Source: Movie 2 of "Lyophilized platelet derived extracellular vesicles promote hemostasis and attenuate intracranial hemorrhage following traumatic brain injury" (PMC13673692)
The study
The authors test freeze-dried vesicles made from human platelets (LPEVs) in assays of bleeding, clotting and endothelial barrier function, in cell culture, in mice and in human blood.

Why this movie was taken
It belongs to a set of three time-lapse movies of human brain microvascular endothelial cells grown to confluence in 96-well plates and imaged in an Incucyte: untreated, thrombin, or thrombin plus LPEV. Thrombin (2 U/mL, 5 min at 37 °C) is the challenge; LPEVs, where used, were added 30 min before it. By file order this is most likely the thrombin-only movie, but the file has no treatment label, so this is not certain. Single greyscale panel; no fluorescent marker is mentioned. The printed clock runs from 0 h 0 m to 2 h 0 m (the methods give one image every 20 min for 3 h, but the file has about 31 distinct frames). Scale bar 400 µm; printed field 0.80 x 0.66 mm.

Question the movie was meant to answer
Does the area covered by cells, or the gaps between them, change over time under this treatment, and if so, where and when?

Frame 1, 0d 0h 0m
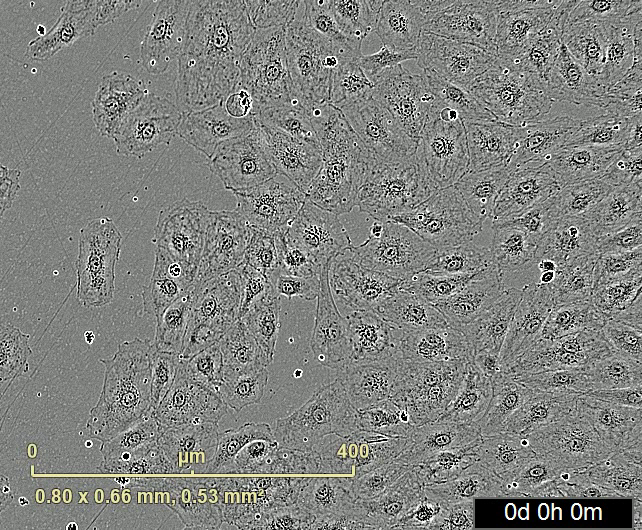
Human brain microvascular endothelial cells line the brain's smallest vessels, where claudin-5 tight junctions and VE-cadherin adherens junctions, anchored to cortical actin, hold them in a thin sheet that restricts leakage. From other endothelial work, thrombin cleaves the receptor PAR1, raising calcium and activating RhoA and ROCK; myosin then pulls on actin while junctions loosen. In umbilical vein cells leakage peaks within about 10 min and returns to baseline by about an hour, as Rac1 recovers (PMC4254100). The movie asks whether such retraction occurs here, and the three-movie set asks whether platelet vesicles limit it.

At clock zero the cells are well spread: phase contrast shows flat, thin-edged bodies with oval nuclei, prominent nucleoli and granules, probably organelles and vesicles, clustered around the nucleus. On one side they form a nearly continuous cobblestone sheet with closely apposed borders. The sheet is not fully confluent, though: it ends at a ragged free margin with a few isolated cells beyond, and several openings already interrupt it. A few small, refractile bodies could be dead or detached cells, or living cells that are only rounded; the largest two sit as a touching pair beside one opening.

I see no widespread rounding or retraction, but the clock's zero relative to thrombin exposure is unknown, so these openings could be incomplete growth or an early response. They are the baseline; closed-looking borders may still leak at molecular scale.

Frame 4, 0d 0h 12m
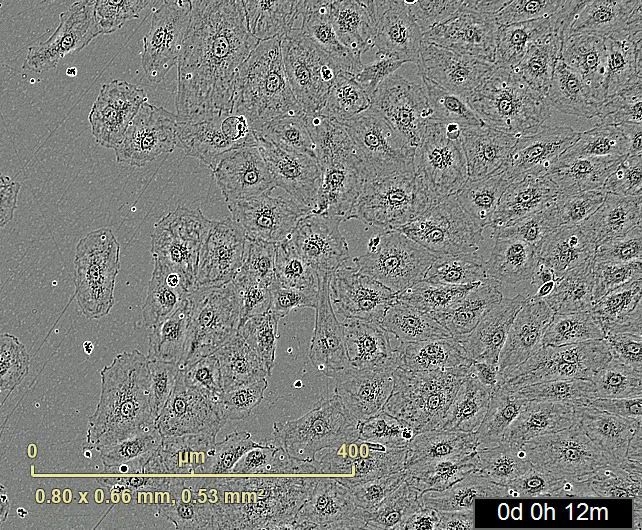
Over these first 12 minutes, the endothelial cells remodel their edges locally but do not retract as a sheet. Along the free margin and around some existing openings, borders become darker and more jagged. In the interior, one cell beside the opening near the paired refractile bodies draws out a pointed, granular tip by 8 min that is still there at 12 min, and dark material gathers along the lower edge of a cell above the central opening. These changes fit edges folding or thickening as actomyosin tension rises, possibly the start of a thrombin response, though ordinary ruffling or tail retraction could look the same, and a focus shift may add to the darker outlines.

The cells otherwise stay flat: isolated ones keep nearly their full length, and most interior neighbours remain apposed. The central opening may be slightly wider, but I see no clear loss of covered area. Much of the apparent common displacement is field drift, not migration. Strong, field-wide contraction is therefore not evident yet, although junctions could already leak without visible gaps.

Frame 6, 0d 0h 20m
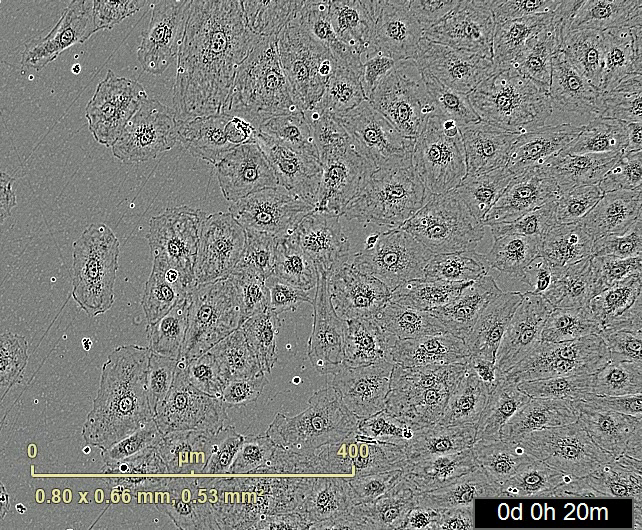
A few individual endothelial cells now pull in their extensions, while the sheet as a whole holds its spread shape. The clearest case is a narrow cell wedged among its neighbours toward the top: it still has its long tail at 12 min, has lost it by 16 min, and is a compact triangle by 20 min. A small interior cell below the refractile pair also becomes more compact and darkly granular. The pair itself changes too: its darker member shrinks away and only one elongated body remains. At that pair's opening, borders have sharpened into taut, inward-curving arcs spanning between anchored corners.

This geometry fits actomyosin pulling on edges held at a few adhesions, and the tail's withdrawal within about 4 min suggests rear adhesions released. RhoA–ROCK signalling from thrombin could drive both, but so could ordinary migration in an unfinished sheet.

Neighbours remain closely apposed, isolated cells keep their length, and the central opening shows no clear net widening. In other endothelia, thrombin-induced gaps often appear within this time, but without a known exposure time, their absence here does not identify the treatment.

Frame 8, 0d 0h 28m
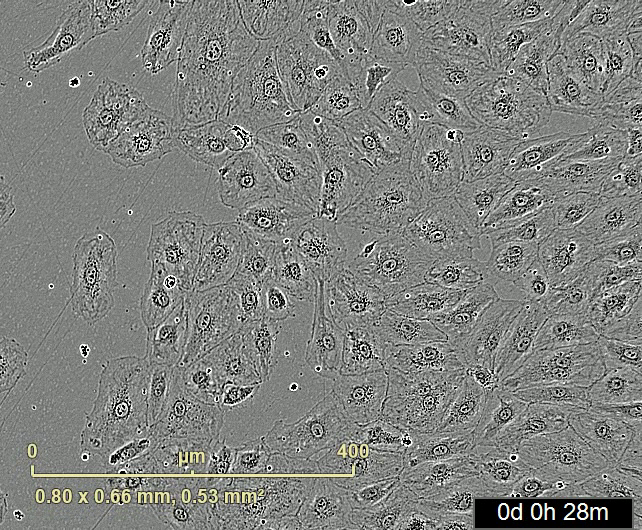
The endothelial cells are contracting and respreading individually and out of step, so the sheet shows local shape turnover rather than one coordinated retraction. Beside the central opening, a small cell withdraws its pointed extension by 24 min and remains compact at 28 min, while a neighbour on the lower rim becomes darker and more angular. The triangular cell toward the top stays contracted. Deeper in the sheet, however, the remaining body of the refractile pair flattens between 24 and 28 min into a small oval cell with a visible nucleus, so it was a living, rounded cell rather than a corpse. A bright-edged cell below the central opening also loses its thick rim.

Withdrawal probably reflects actomyosin tension and adhesion release; flattening suggests Rac-driven protrusion and new adhesion, though neither pathway is seen directly. Sharper borders may partly reflect focus.

Most neighbours still touch, and I see no clear net change in covered area. The mixture could be a patchy thrombin response with early recovery, or ordinary movement in an incomplete monolayer.

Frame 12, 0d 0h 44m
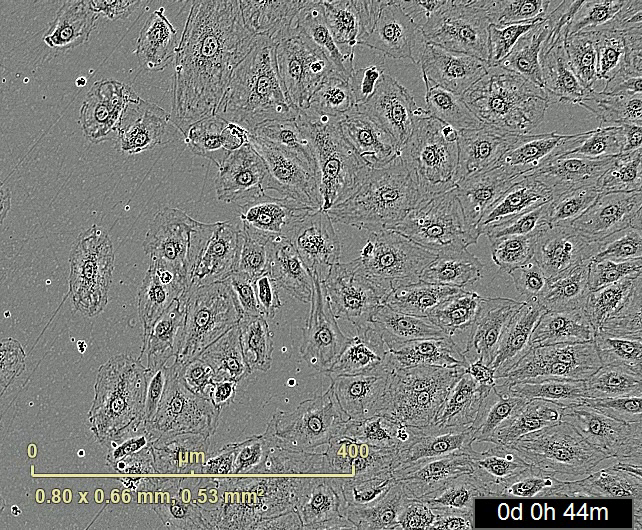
The endothelial cells now shift toward net retraction, and real gaps widen between neighbours. Deep in the sheet, two small openings enlarge separately from 32 to 40 min; by 44 min the thin cell sheet between them has withdrawn, merging them into one gap, and a bordering cell is left with a thick, dark edge. At the free margin, a touching pair shrinks and partly separates, and an elongated cell nearby loses its tail. On the rim of the central opening, cells become narrow and bright-edged, and the triangular cell toward the top rounds further.

Thin lamellae give way while cell bodies stay attached, which suggests that actomyosin tension is now exceeding adhesion at weakly held edges. Thrombin-driven RhoA–ROCK signalling could explain this, but stress or migration in an incomplete sheet could too. The early recovery I suggested at 28 min now looks unlikely for the sheet as a whole. The response remains patchy: many interior neighbours still touch, and the long isolated cell at the margin stays spread.

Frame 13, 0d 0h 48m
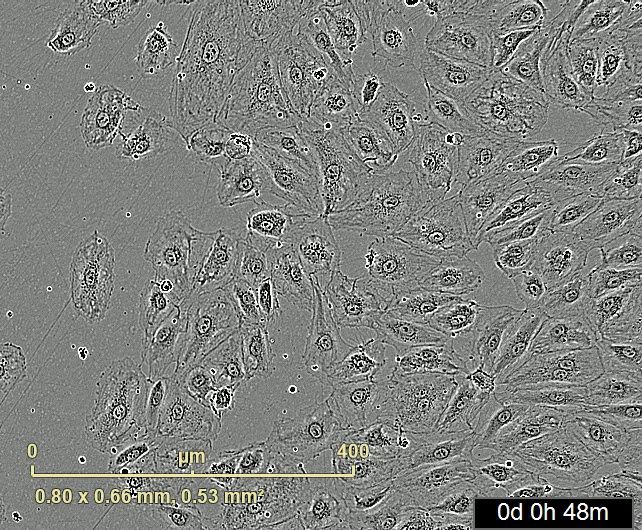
Retraction now spreads further into the sheet, with new gaps opening at separate cell borders. On the far side of the central opening, two neighbours that still touched at 44 min part around a small lens-shaped gap, leaving one with a thick, dark edge. Another gap opens where a flat cell near the lower part of the sheet shortens into a narrow, bright-edged body. Higher up, an elongated cell beside an existing opening loses its long tail and ends bluntly within these 4 min, and the pair at the free margin pulls further apart.

Gaps at scattered contacts suggest that tension is rising in many cells and the weakest junctions fail first. Thrombin-driven RhoA–ROCK contraction fits, but movement or stress in an incomplete sheet remains possible. The compact cell at the hub of a radial cluster rounds up further; it may be contracting strongly or beginning to die or be extruded.

Many neighbours still touch, and the long isolated cell stays spread, so the response remains uneven.

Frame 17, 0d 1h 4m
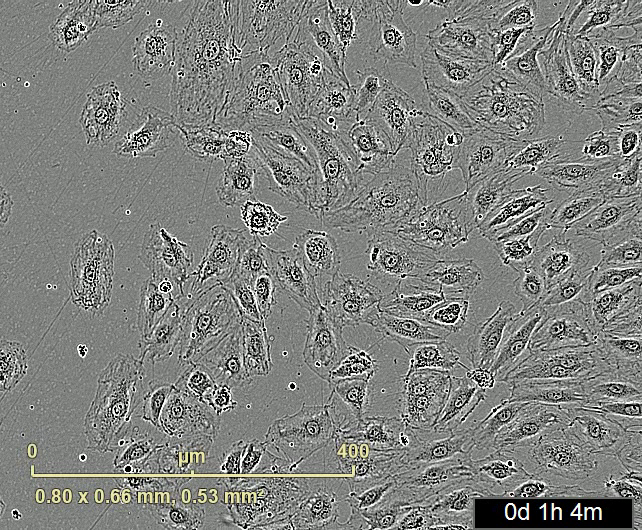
The endothelial cells keep pulling in, and gaps now join into larger openings; bare ground inside the sheet grows by about 60% over these 16 min. Beside the radial cluster, the thin lamella at the top of the nearest cell withdraws by 56 min, so the opening near it extends down toward the hub. The broad, flat binucleate cell on the hub's other side pulls its outer border into a thick, straight edge by 56 min and then narrows. The bright-edged cell across the gap rounds further, while the long cell bordering the central opening loses its tail between 48 and 52 min. Another cell on that opening's far rim becomes a jagged, nearly isolated body. At the free margin, a cell that was still angular at 52 min rounds up by 56 min and is covered in blebs from about 1 h, as happens when cortical tension rises and membrane bulges off the cortex.

Thin strands still tether the hub to a neighbour, as expected when tension strips lamellae but leaves some adhesions. The hub cell has not detached, so extrusion remains unproven. Sustained thrombin–RhoA–ROCK contraction fits, though general stress could too.

Recovery is local: toward the top, the triangular cell flattens and an isolated marginal cell respreads. Overall, covered area falls.

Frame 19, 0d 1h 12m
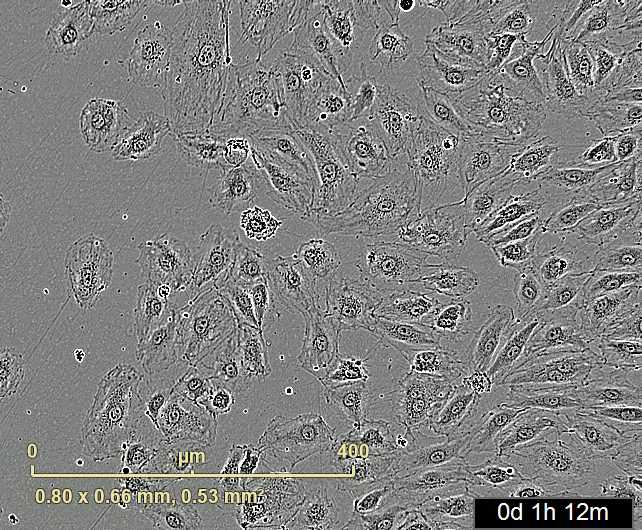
Some contracted endothelial cells now begin to respread, and the gaps stop growing without yet closing. Around the radial cluster, the bright-edged cell across the gap is still rounded at 1 h 8 m, but by 1 h 12 m it has put out a thin skirt. The broad binucleate cell on the hub's other side loses its thick border and flattens, and the spindle-shaped cell above the hub fans out a lamella into the opening. On the central opening's rim, one narrow, bright-edged cell broadens, while the jagged cell stays compact and draws in further.

Thin sheets pushing out from several cells suggest that actomyosin tension is falling there while Rac-driven protrusion and new adhesions take over, as in other endothelia after thrombin (PMC4254100), though neither is visible here. Elsewhere contraction is still arriving. The long isolated cell, spread until now, pulls in one pole, leaves retraction fibres at 1 h 8 m and ends about a fifth shorter. The marginal cell that rounded earlier stays rounded and blebbing, the hub cell stays compact, and near the top the very large cell draws one side into a taut, straight edge beside a widening gap. Response time therefore differs by tens of minutes between cells in the same medium.

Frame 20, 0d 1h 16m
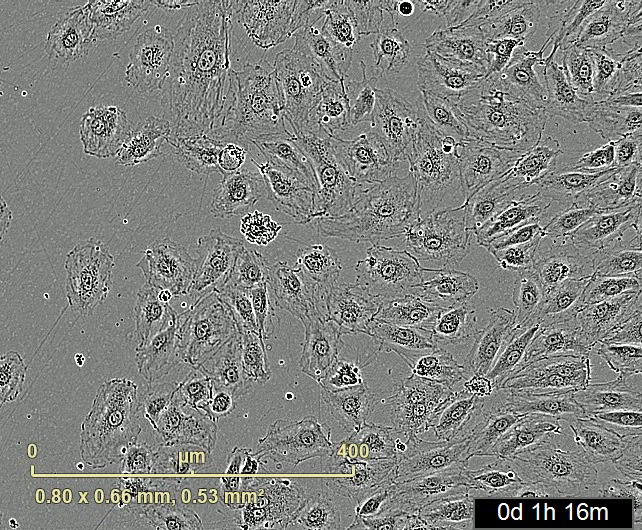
New endothelial borders now give way, although the cells that respread by 1 h 12 m mostly keep their gains. On the other side of the hub from the broad binucleate cell, a second, fan-shaped binucleate cell, flat and in contact at 1 h 12 m, draws its outer border into a thick, straight edge within 4 min. Its neighbour's facing edge also darkens and bends inward, leaving a clear gap where thin lamellae had nearly met. On the far side of the central opening, a broad cell folds its upper margin into a thick, dark ridge.

Paired recoil on both sides of one border suggests that a junction under tension failed and both edges sprang back. Residual thrombin signalling could sustain that tension, since RhoA stays active for up to 2 h after thrombin in umbilical vein cells (PMC4320108), but so could ordinary edge cycling in an incomplete sheet.

Respreading persists elsewhere: the broad binucleate cell stays flat, the spindle-shaped cell above the hub keeps its lamella, and the bright-edged cell across the gap keeps its skirt. The hub cell stays compact and attached. The sheet is therefore turning over its contacts, and its open area neither grows nor shrinks clearly.

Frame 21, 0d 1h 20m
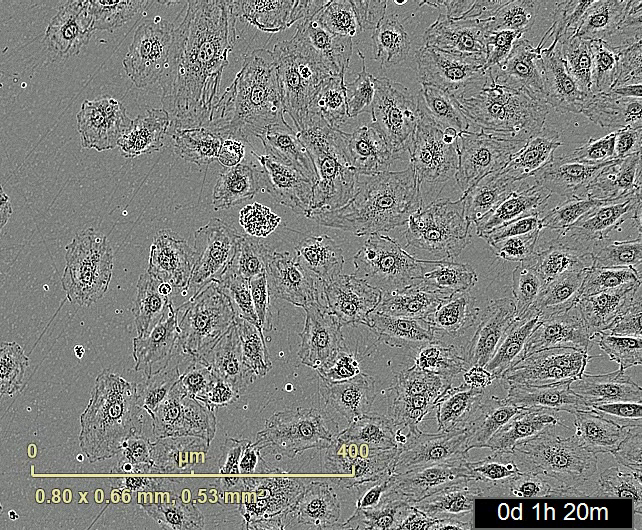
The endothelial cells keep exchanging retraction for respreading, with no clear net closure. Below the hub, a spindle-shaped cell and its granular neighbour, the broad binucleate cell, still largely touching at 1 h 16 m, now draw apart along dark, folded edges and expose a small new gap. Beyond the fan-shaped binucleate cell, whose border stays thick and straight, the cell facing its gap becomes darker and narrower, while a thin strand still bridges the gap. Across the central opening, the broad cell's dark ridge extends further along its upper margin.

Meanwhile, the bright-edged cell across the gap from the hub loses more of its rim and flattens, as does a rounded cell on the near rim of the central opening. The respreading noted at 1 h 12 m therefore persists in these cells.

Neighbours sharing the same medium behave oppositely, so local tension and adhesion probably decide which edges fail. Lingering thrombin–RhoA signalling could keep tension high, but ordinary edge cycling fits too. The hub cell remains compact and attached.

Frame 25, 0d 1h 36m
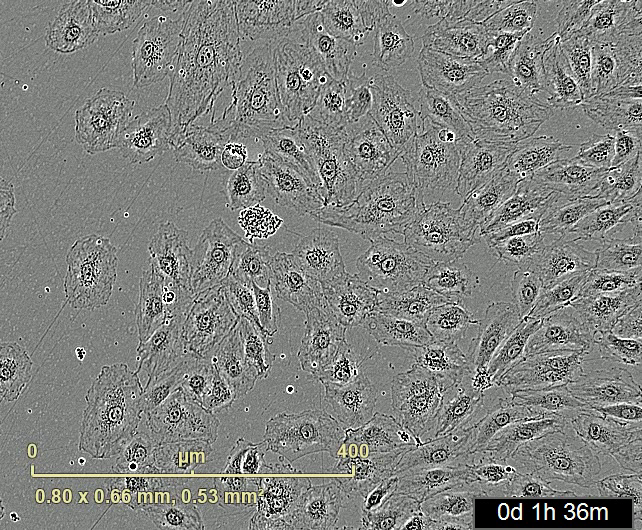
The endothelial cells now respread more widely, beginning to recover cover without resealing the sheet. Beside the hub, the fan-shaped binucleate cell holds its thick border through 1 h 28 m, then thins and flattens it by 1 h 36 m, narrowing the gap beyond. The bright-edged cell across the other gap loses most of its rim, the once-rounded cell on the central opening flattens, and below the hub the two recently parted neighbours lose their folded edges and come close again.

Edges smoothing over several frames suggest myosin tension is falling and Rac-driven lamellae are reattaching, as other endothelia do after thrombin, though ordinary edge cycling remains possible.

Contraction continues elsewhere: the marginal cell that rounded at 56 min is still rounded and covered in blebs. Along the large opening above the hub, a small oval cell narrows as its neighbour's lower margin darkens, and that opening stays bare. A narrow cell on the central opening's rim pulls its side into a taut, inward curve. The hub cell remains compact and attached, so it has not been extruded.

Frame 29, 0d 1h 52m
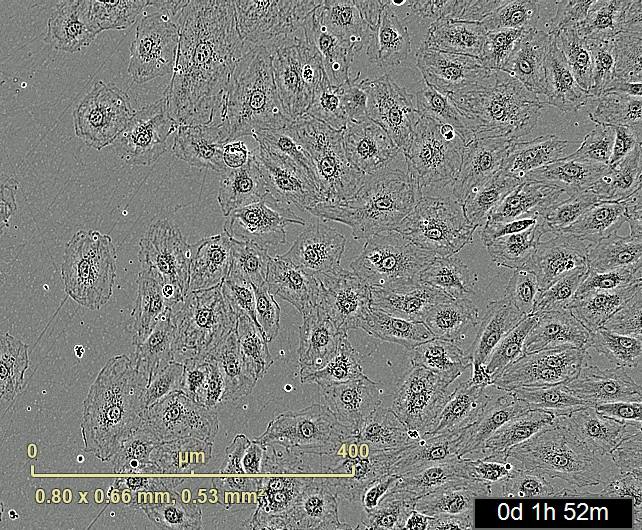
Recovery now dominates: contracted endothelial cells respread, even one that looked close to detaching. At the free margin, the rounded, heavily blebbed cell starts flattening by 1 h 40 m and by 1 h 44 m is a thin cell with a visible nucleus and a pointed extension, still spread at 1 h 52 m. Its blebbing, which lasted about 40 min, was therefore reversible, as expected when cortical myosin pressure falls and adhesions re-form, rather than terminal apoptosis; completion of division is an alternative, though I see no sister cell. On the central opening's rim, the narrow cell that was drawn taut broadens, and the fan-shaped binucleate cell by the hub stays flat. Near the top, the very large cell's fringed border comes closer to its neighbour.

Contraction persists locally. Above the large opening, a slender cell becomes dark and narrow by 1 h 44 m and stays so, while below the hub a thin tether seen at 1 h 44–1 h 48 m is gone by 1 h 52 m. The major openings remain bare, so cells are regaining shape faster than the sheet is resealing. This fits waning thrombin signalling but does not identify the treatment.

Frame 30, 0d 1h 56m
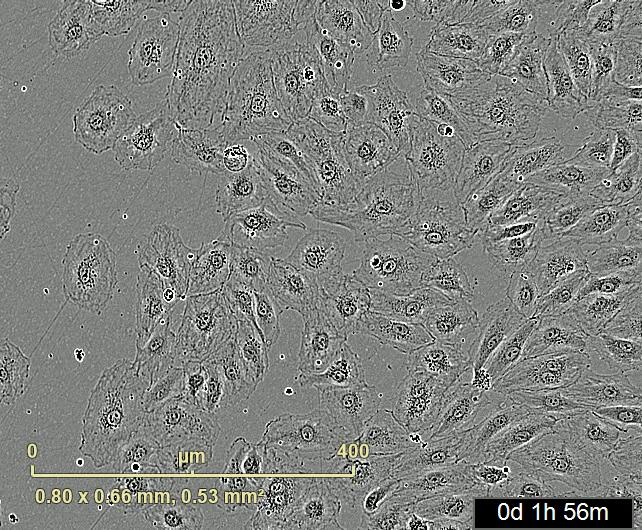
The endothelial cells continue their uneven recovery, changing little over these 4 min. Beside the large opening above the hub, the small oval cell that had narrowed now shows a broader, thin outline around its nucleus. The slender, dark cell above that opening becomes slightly paler, though it is still narrow. Both changes fit falling myosin tension and renewed lamellar spreading, but a small focus change could account for part of them.

Tension has not gone everywhere: on the opposite side of the opening, one cell draws its tip into a darker, more angular corner, and a slender cell beyond the oval one keeps a sharp, bright-edged border. The fan-shaped binucleate cell stays flat, the formerly blebbed marginal cell stays spread, and the hub cell remains compact and attached.

The main openings persist, so respreading individual cells is still not enough to rebuild continuous contact. This fits a waning thrombin response or continuing edge turnover in an incomplete sheet.

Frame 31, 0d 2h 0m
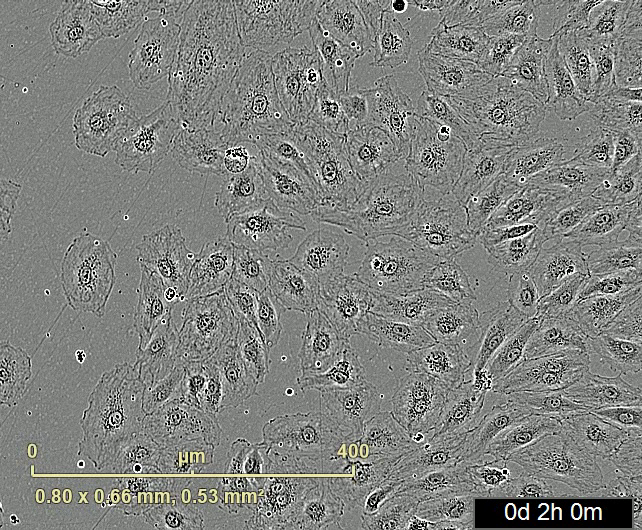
The endothelial cells end the movie still adjusting single edges, with no sheet-wide change in these last 4 min. Across the large opening above the hub, the cell whose tip had drawn into a dark corner loses much of that thick edge, and the bright border between the two spindle-shaped cells above the hub softens as they look flatter. Both fit easing actomyosin tension and lamellar spreading, though focus could contribute. The slender cell above the opening is as dark and bright-edged as before, so its paling at 1 h 56 m was probably not relaxation.

The hub cell remains compact and attached, and the main openings stay bare. Over two hours, then, bare ground inside the sheet held steady to about 28 min, grew about 2.5-fold from about 32 min to just past 1 h at weakly held borders, levelled off, and by the end had given back roughly a fifth of its peak as cells respread. Transient thrombin–RhoA contraction fits this course. Ordinary edge turnover alone fits poorly, because the untreated companion sheet opens no such gaps over the same time, although that sheet began confluent and this one did not.

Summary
Brain endothelial cells keep a sheet closed by balancing actomyosin tension against junctions and matrix adhesions. In other endothelia, thrombin tips that balance through PAR1, RhoA and ROCK, and Rac-driven spreading later restores it, usually within about an hour (PMC4254100). None of these molecules is visible here.

At clock zero the cells were flat and mostly touching, but the sheet already had openings and a free margin. Until about 28 min, single cells contracted and respread out of step, and one rounded, refractile body flattened into a living cell. From about 32 min to just past 1 h, thin lamellae withdrew at scattered borders, gaps opened and merged, many cells became narrow with thick edges, and one marginal cell rounded up and blebbed. From 1 h 12 m some cells respread while other borders failed for the first time, so open area levelled off. Flattening was widespread from about 1 h 36 m. By 2 h most cells were flat again, and the very large cell near the top had regained close contact with its neighbour. Several large openings stayed bare, so cell shape recovered more fully than sheet continuity.

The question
Yes, covered area changes. After drift correction, bare ground in the field rises from about 18% (steady to 28 min) to about 23–24% at 1 h 12 m, then falls to about 21% at 2 h. Gaps inside the sheet grow about 2.5-fold and then lose roughly 15–20% of that peak. The exact area depends on where a thin lamella is judged to end, but the course does not. The main sites are the merged opening above the hub, the strip between hub and central opening, and the opening by the triangular cell near the top.

The companions help with cause. The untreated sheet shows no such trend, so turnover alone is unlikely. In the second movie of the set, many cells round up from about 12–16 min, and bare ground rises from about 45% to about 62% by about 40 min before partly recovering. The present cells respond later and less. The legends say thrombin causes loss of cell density and vesicles mitigate it; if the files follow the legends' order, this is the third movie, thrombin plus vesicles, rather than thrombin alone. That is likely but not certain: no label says so, exposure times are unknown, starting densities differ strongly, and each condition is one field.

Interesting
1. A marginal cell spread at 28 min rounded by 56 min, blebbed from about 1 h to 1 h 36 m, then became flat with a visible nucleus by 1 h 44 m. This suggests reversible cortical contraction rather than death (fairly sure it recovered; cause unsure, as I saw no sister cell to support division). Test with a caspase reporter, a DNA dye and ROCK inhibition.

2. The long isolated marginal cell stayed spread for an hour while touching cells retracted, then pulled in one pole between about 1 h 4 m and 1 h 12 m, becoming about a fifth shorter, and later broadened again. Pull from neighbours is therefore not required; the second movie's isolated cells also round strongly. Cells may differ in receptor signalling or adhesion (moderate confidence in the timing, low in the cause). Test with calcium imaging and traction microscopy in sparse and dense cultures.

3. Two different binucleate cells on opposite sides of the hub contracted one border each, about 20 min apart: the broad one from about 52–56 min to 1 h 8 m, the fan-shaped one from 1 h 16 m to about 1 h 28 m. Each edge stayed thick for roughly 12–16 min before flattening. This could be a local contract-and-relax pulse that starts when a junction fails (fairly sure of the timing, unsure of mechanism). Test with RhoA/Rac biosensors and labelled VE-cadherin.

